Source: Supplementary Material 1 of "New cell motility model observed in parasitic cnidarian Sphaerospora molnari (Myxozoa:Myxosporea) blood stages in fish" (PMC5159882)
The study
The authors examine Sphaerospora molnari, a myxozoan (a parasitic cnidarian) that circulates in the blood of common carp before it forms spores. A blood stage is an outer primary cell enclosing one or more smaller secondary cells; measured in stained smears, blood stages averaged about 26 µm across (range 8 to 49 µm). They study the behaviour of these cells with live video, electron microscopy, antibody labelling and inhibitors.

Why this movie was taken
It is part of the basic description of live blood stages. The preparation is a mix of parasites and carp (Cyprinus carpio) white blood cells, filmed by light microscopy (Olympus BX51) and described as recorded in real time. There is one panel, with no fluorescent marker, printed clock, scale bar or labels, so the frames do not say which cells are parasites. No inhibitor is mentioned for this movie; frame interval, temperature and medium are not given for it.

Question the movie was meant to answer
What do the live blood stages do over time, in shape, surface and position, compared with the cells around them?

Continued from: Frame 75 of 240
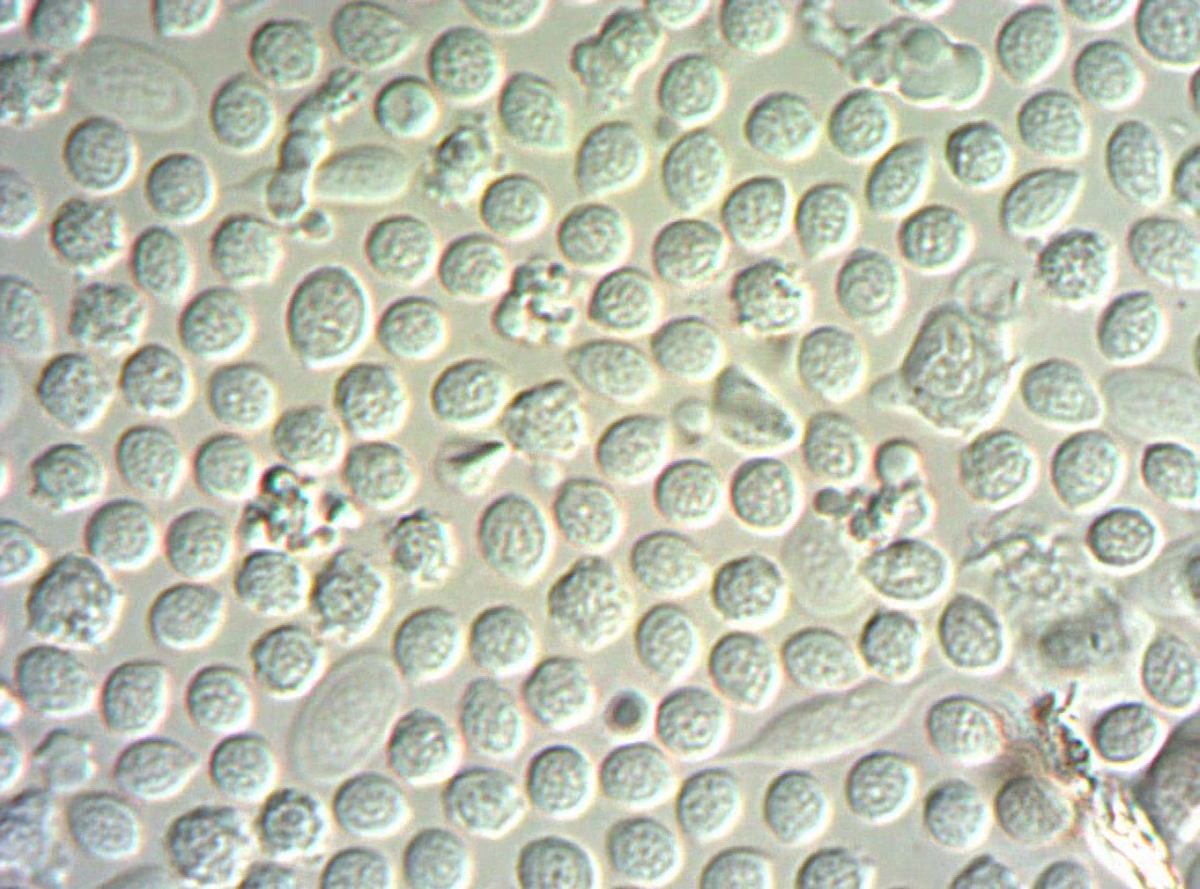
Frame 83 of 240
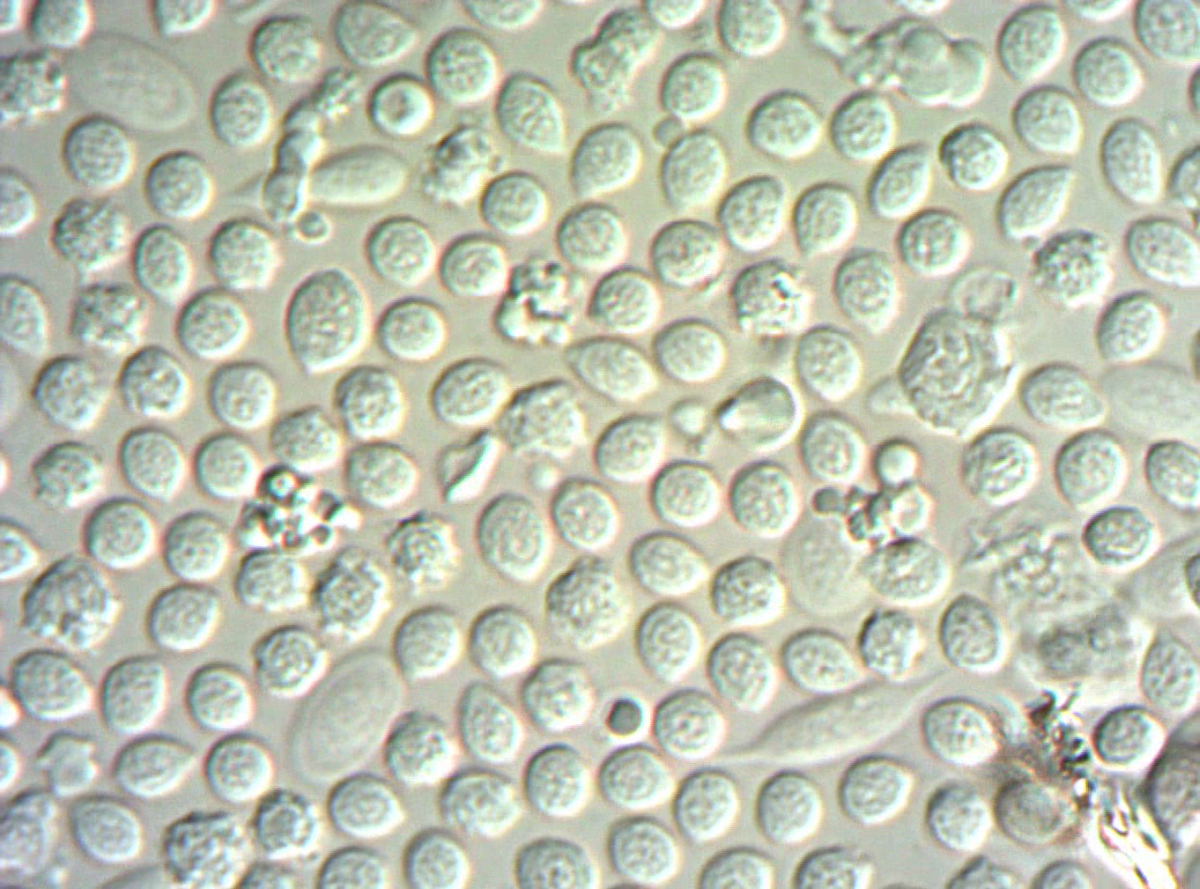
The larger candidate parasite now folds so sharply that rotation of a rigid disc no longer explains it. Its angular wedge flattens toward horizontal, its upper edge becomes notched, and within about a frame a dark, deep crease crosses the body beside a small rounded knob. By two or three frames later the knob is gone as a separate feature, and the cell is a smooth, rounded cup with a pointed end. The primary cell has probably folded a flap over and reopened; the knob could be a curled rim or a bulging secondary cell.

Its axis runs from one diagonal through horizontal to the other, counterclockwise, so the shared clockwise sense I described did not persist.

In the smaller cell, the dark edge swings from nearly flat to upright before the body becomes a thin, curved diagonal blade; whether the fold moves or the cell turns is unclear. Actin-driven bending fits both, but neither leaves its resting leukocyte neighbours.

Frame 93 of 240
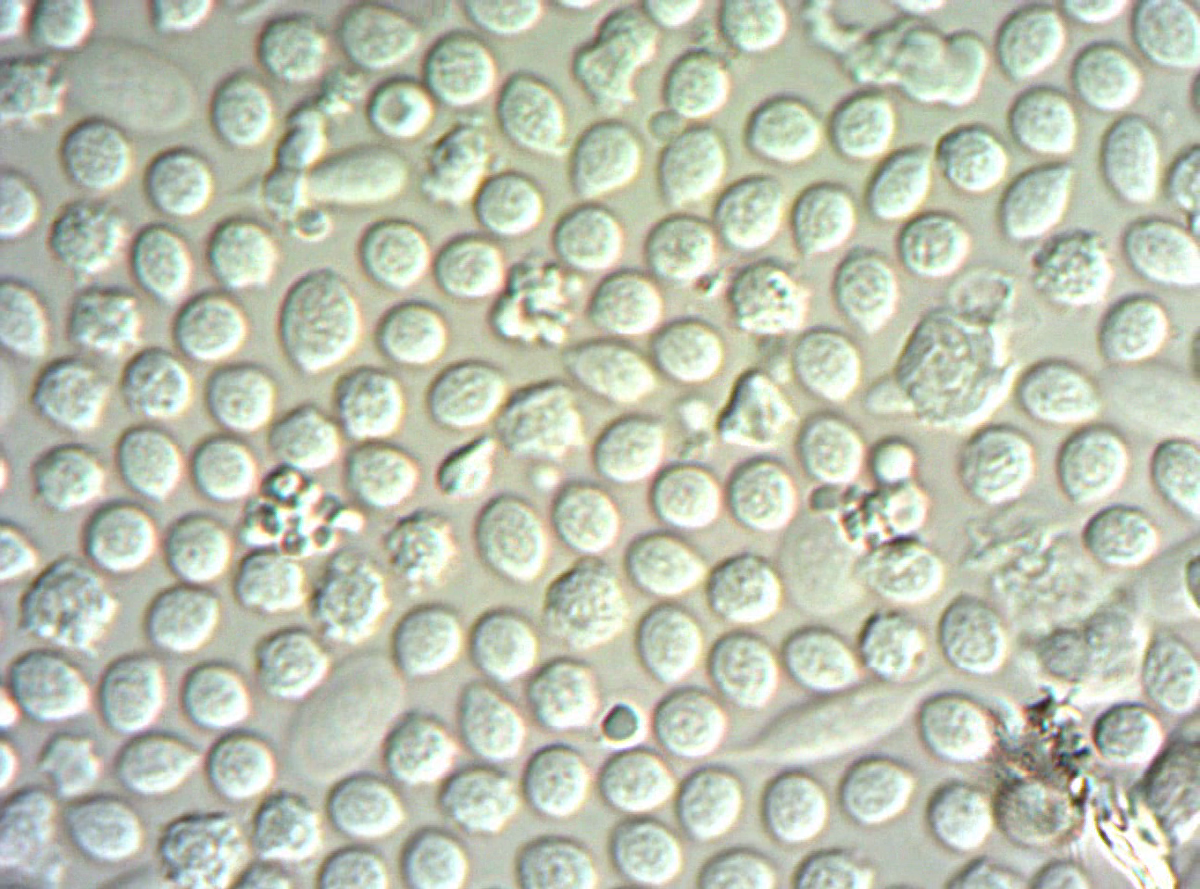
Both candidate parasites flatten out and then crumple, so the whole sheet-like primary cell seems to bend, beyond a single flap folding over. The larger one opens from its pointed cup into a broad, bean-shaped oval with a shallow dent in its rim. It then draws up into a teardrop with a bright ridge, shrinks to a hooked, narrower profile and ends as a three-cornered body with sharp creases. Rotation can shift a face-on disc to edge-on, but it does not readily make new corners and converging creases. A rounded patch seen while it lies open could be an enclosed secondary cell or just a dimple.

The smaller cell goes from bent blade to pale oval, triangle and slim leaf, a similar sequence with its own shapes, which suggests each cell generates its own motion. Cortical actin folding the surface remains the likely, untested cause. The bending still brings no net travel, and the leukocytes between them stay rounded and in place.

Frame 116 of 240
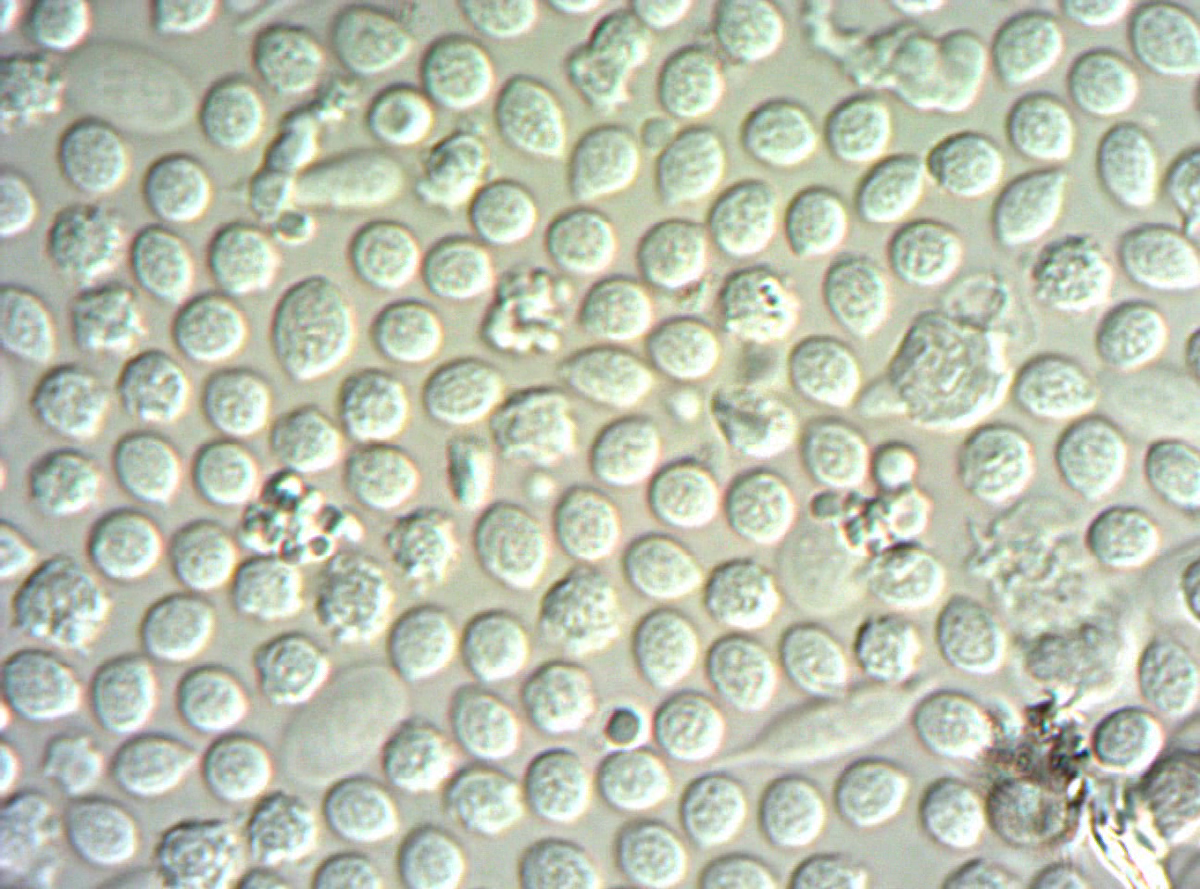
Both candidate parasites keep refolding without a fixed sequence, so their motion looks less like a regular beat than like repeated reshaping of a flexible primary cell. The larger goes from its three-cornered form to a tall, thin crescent with a bright ridge, which swings clockwise to a horizontal cup. The cup then gapes into a deep C with two free arms, and within two frames closes to a rounded body whose rim is a dark, knobbly fold. A solid ovoid could not open like that by tilting, so the primary cell must be hollowed or curled here. It then becomes a creased oval, crumples to a compact body and reopens as a broad, pointed fan.

The smaller cell passes from wedge to pale leaf, creased lens, compact triangle and upright blade, out of step with the larger.

Each new profile takes only a few frames. If this is ordinary video rate, that is probably too fast for protrusion by actin assembly alone; contraction of an existing actin cortex, perhaps with myosin, seems likelier, and actomyosin contractility has been suggested for this species (PMC10861503). A ragged host cell smooths only gradually, while rounded leukocytes barely change. Neither candidate gains ground.

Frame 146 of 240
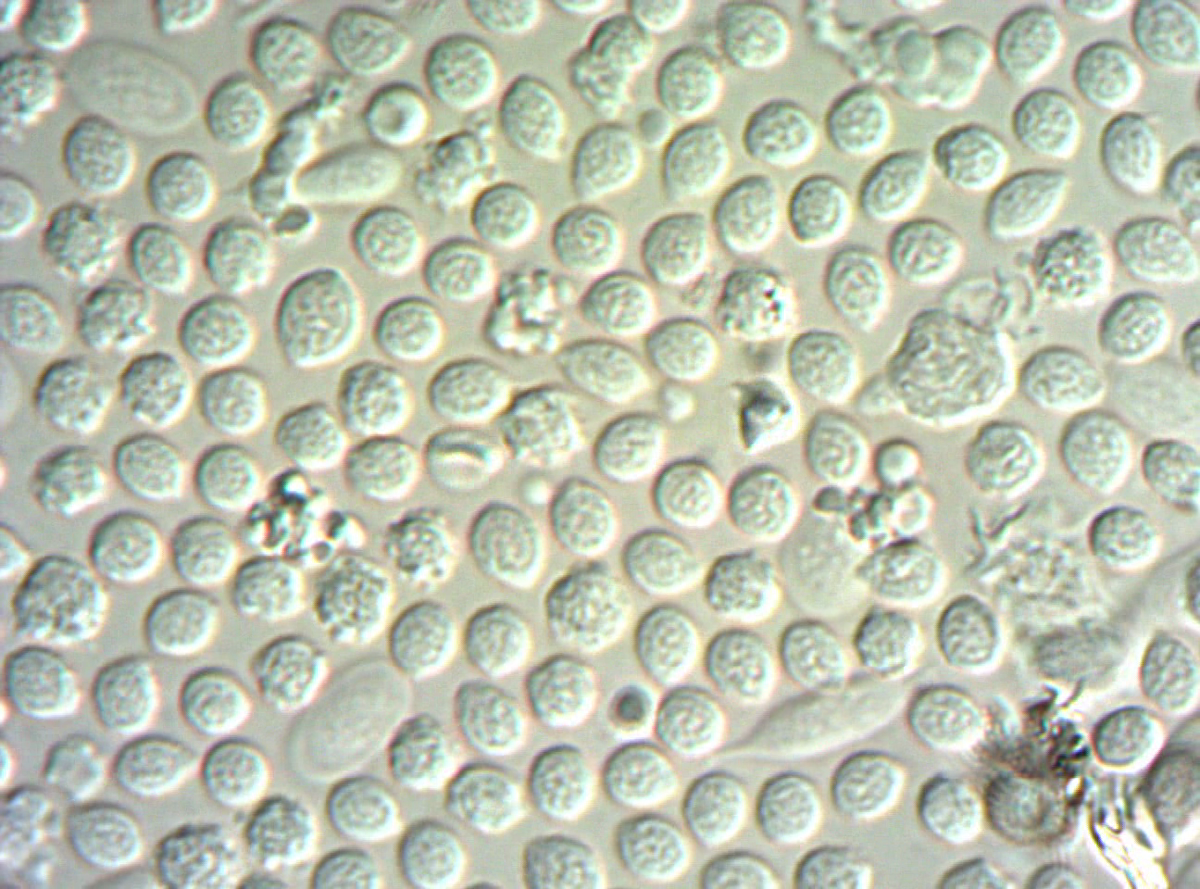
Both candidate parasites alternate between crumpled and open forms, so the primary cell probably folds and unfolds one flexible surface without permanently adding or losing membrane. The larger crumples into a hooked body bristling with two or three thin projections, probably folds in profile, which are lost within about six frames as it lengthens around a sharp crease. Its long axis then turns about 100 degrees clockwise in some ten frames and comes back more than 100 degrees counterclockwise in about the next nine, with a small dark granule helping to follow it, before it draws up into a small dark triangle with a flared edge. The tumbling is therefore non-directional even within one cell.

The smaller opens from a blade into a pale, rounded form, narrows to a rod, throws out a short prong that makes it Y-shaped, then broadens again with an arched bright ridge. That ridge was absent in the earlier open form, which favours a transient surface fold over a fixed internal boundary.

Actin remains a likely driver. Both cells still only turn on the spot, perhaps stirring nearby fluid or hindering leukocyte contact, as has been proposed for this species (PMC6501462); neighbouring leukocytes show no matching reshaping. The larger is about one and a half leukocyte diameters at its longest, which would be at the small end of the reported blood-stage range, so their identity remains inferred.

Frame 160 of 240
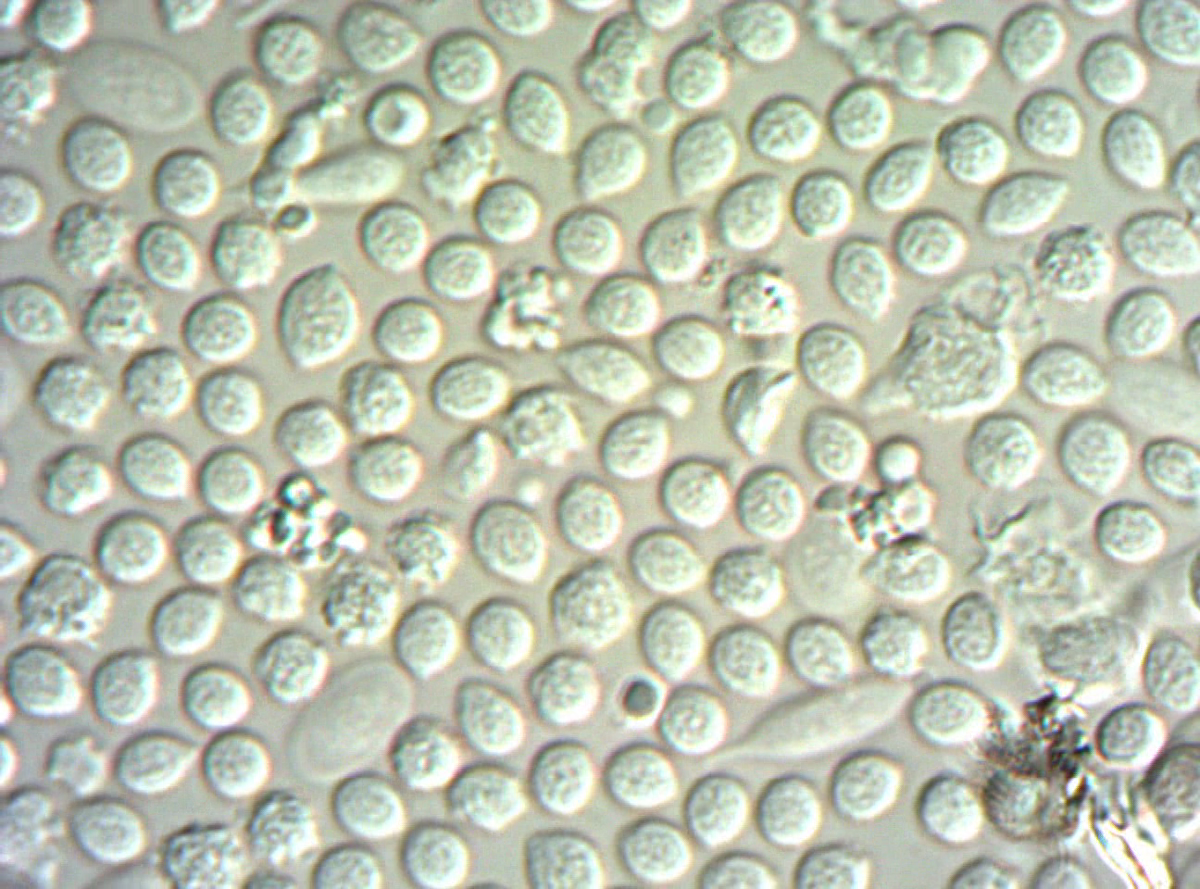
Both candidate parasites reopen from their crumpled or ridged forms and keep turning, now in opposite senses, which is hard to explain by a shared current and favours each cell generating its own torque. The larger unfolds from the dark triangle through a notched, rounded form into a broad oval within about five frames, so the compact state is quickly reversible. It then narrows, and its long axis swings counterclockwise from diagonal through horizontal to nearly upright. A lengthwise groove is followed by a bright, scalloped ridge that is still there as the cell becomes a pointed half-moon. This is probably a fold of the primary cell's membrane carried round with the body, though travel of the fold along the surface is not resolved.

The smaller cell loses its arched ridge and turns clockwise through a pale, angular profile to a half-moon.

Cortical contraction still fits this folding but is not shown. Leukocytes between the two stay rounded and in place, and neither parasite gains ground.

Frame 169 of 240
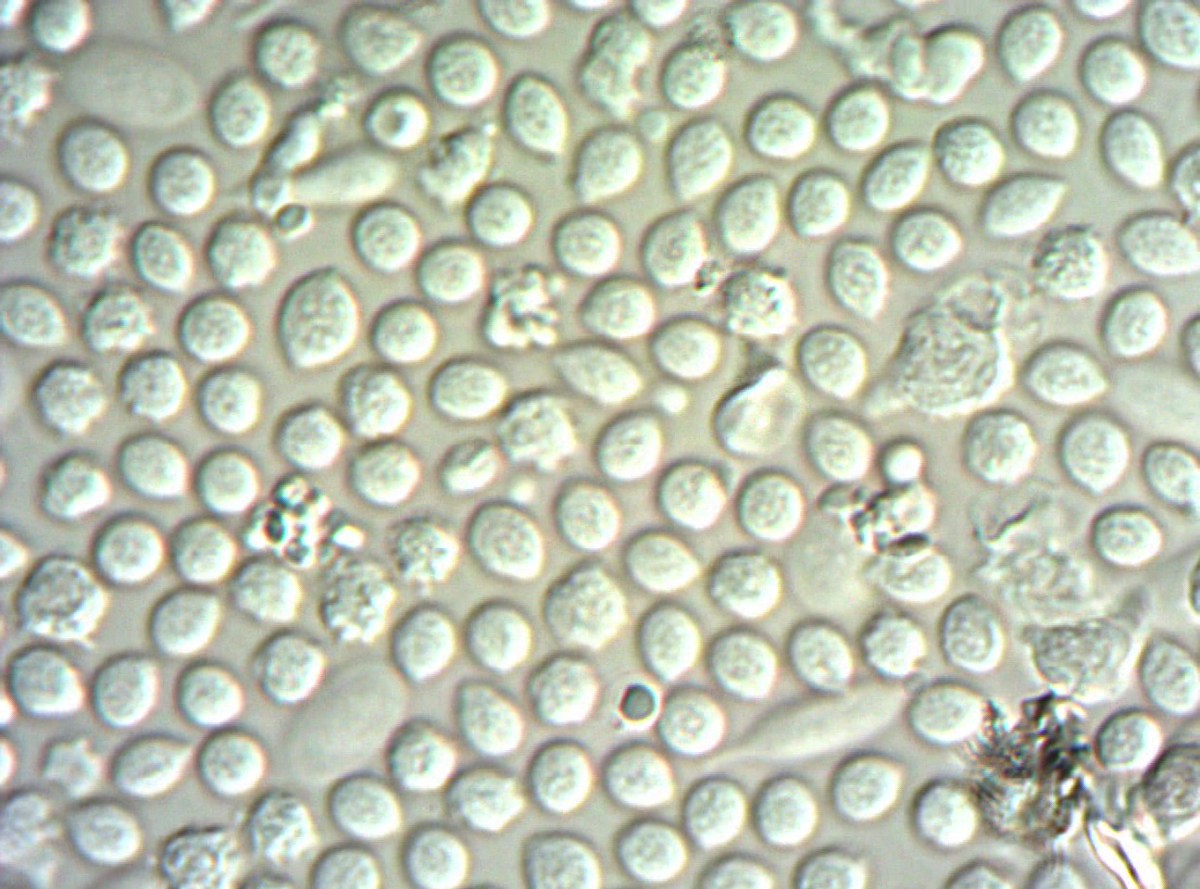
The larger candidate parasite unfolds from a crumpled wedge into its broadest form of this interval, and its turning reverses on the way. Its pointed end first swings clockwise from the bottom to the side as dark creases cross the body. Within two frames the creases smooth into a horizontal oval with a bright ridge, which then tilts counterclockwise and opens into a pale, nearly round sheet with a sharp edge along one rim. The ridge fades as the face opens, which again favours a transient fold of the primary cell. Tilt toward face-on view adds to the widening.

The smaller cell first arches around a crease, then turns clockwise from upright to nearly flat and shortens. The late turns are thus opposed, supporting separate, self-generated forces, perhaps contraction of cortical actin.

A blurred spot between the larger cell and a granular leukocyte holds its place through these turns, as out-of-focus material would, so it gives no sign of a tether. Neither parasite gains ground, and rounded leukocytes stay unchanged.

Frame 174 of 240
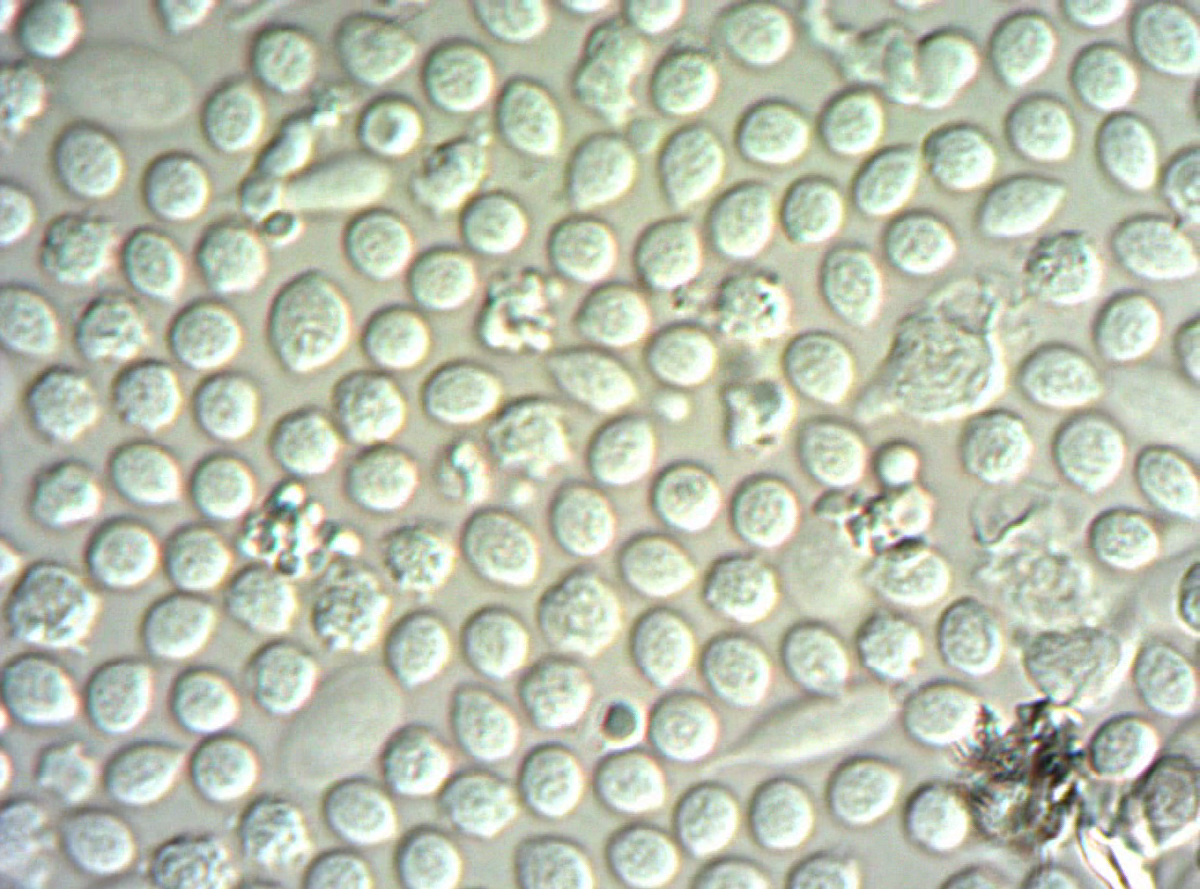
Both candidate parasites crumple within five frames, showing again how quickly the primary cell can gather up an open surface. The larger first narrows from its pale, open face to a slim, slanted crescent, which tilt toward edge-on could explain. Over the last two frames, however, a dark crease cuts in and the body shortens into an angular packet with several bright facets. That step needs real folding, probably by contraction of cortex already in place.

The smaller cell passes from a creased oval to a flat-based dome, then a triangle and a lobed body, ending upright with a pinched, twisted-looking ridge. Both crumple at about the same time, but by different routes, so this is weak evidence for a shared trigger.

Leukocytes show only the small common shift, and neither parasite gains ground.

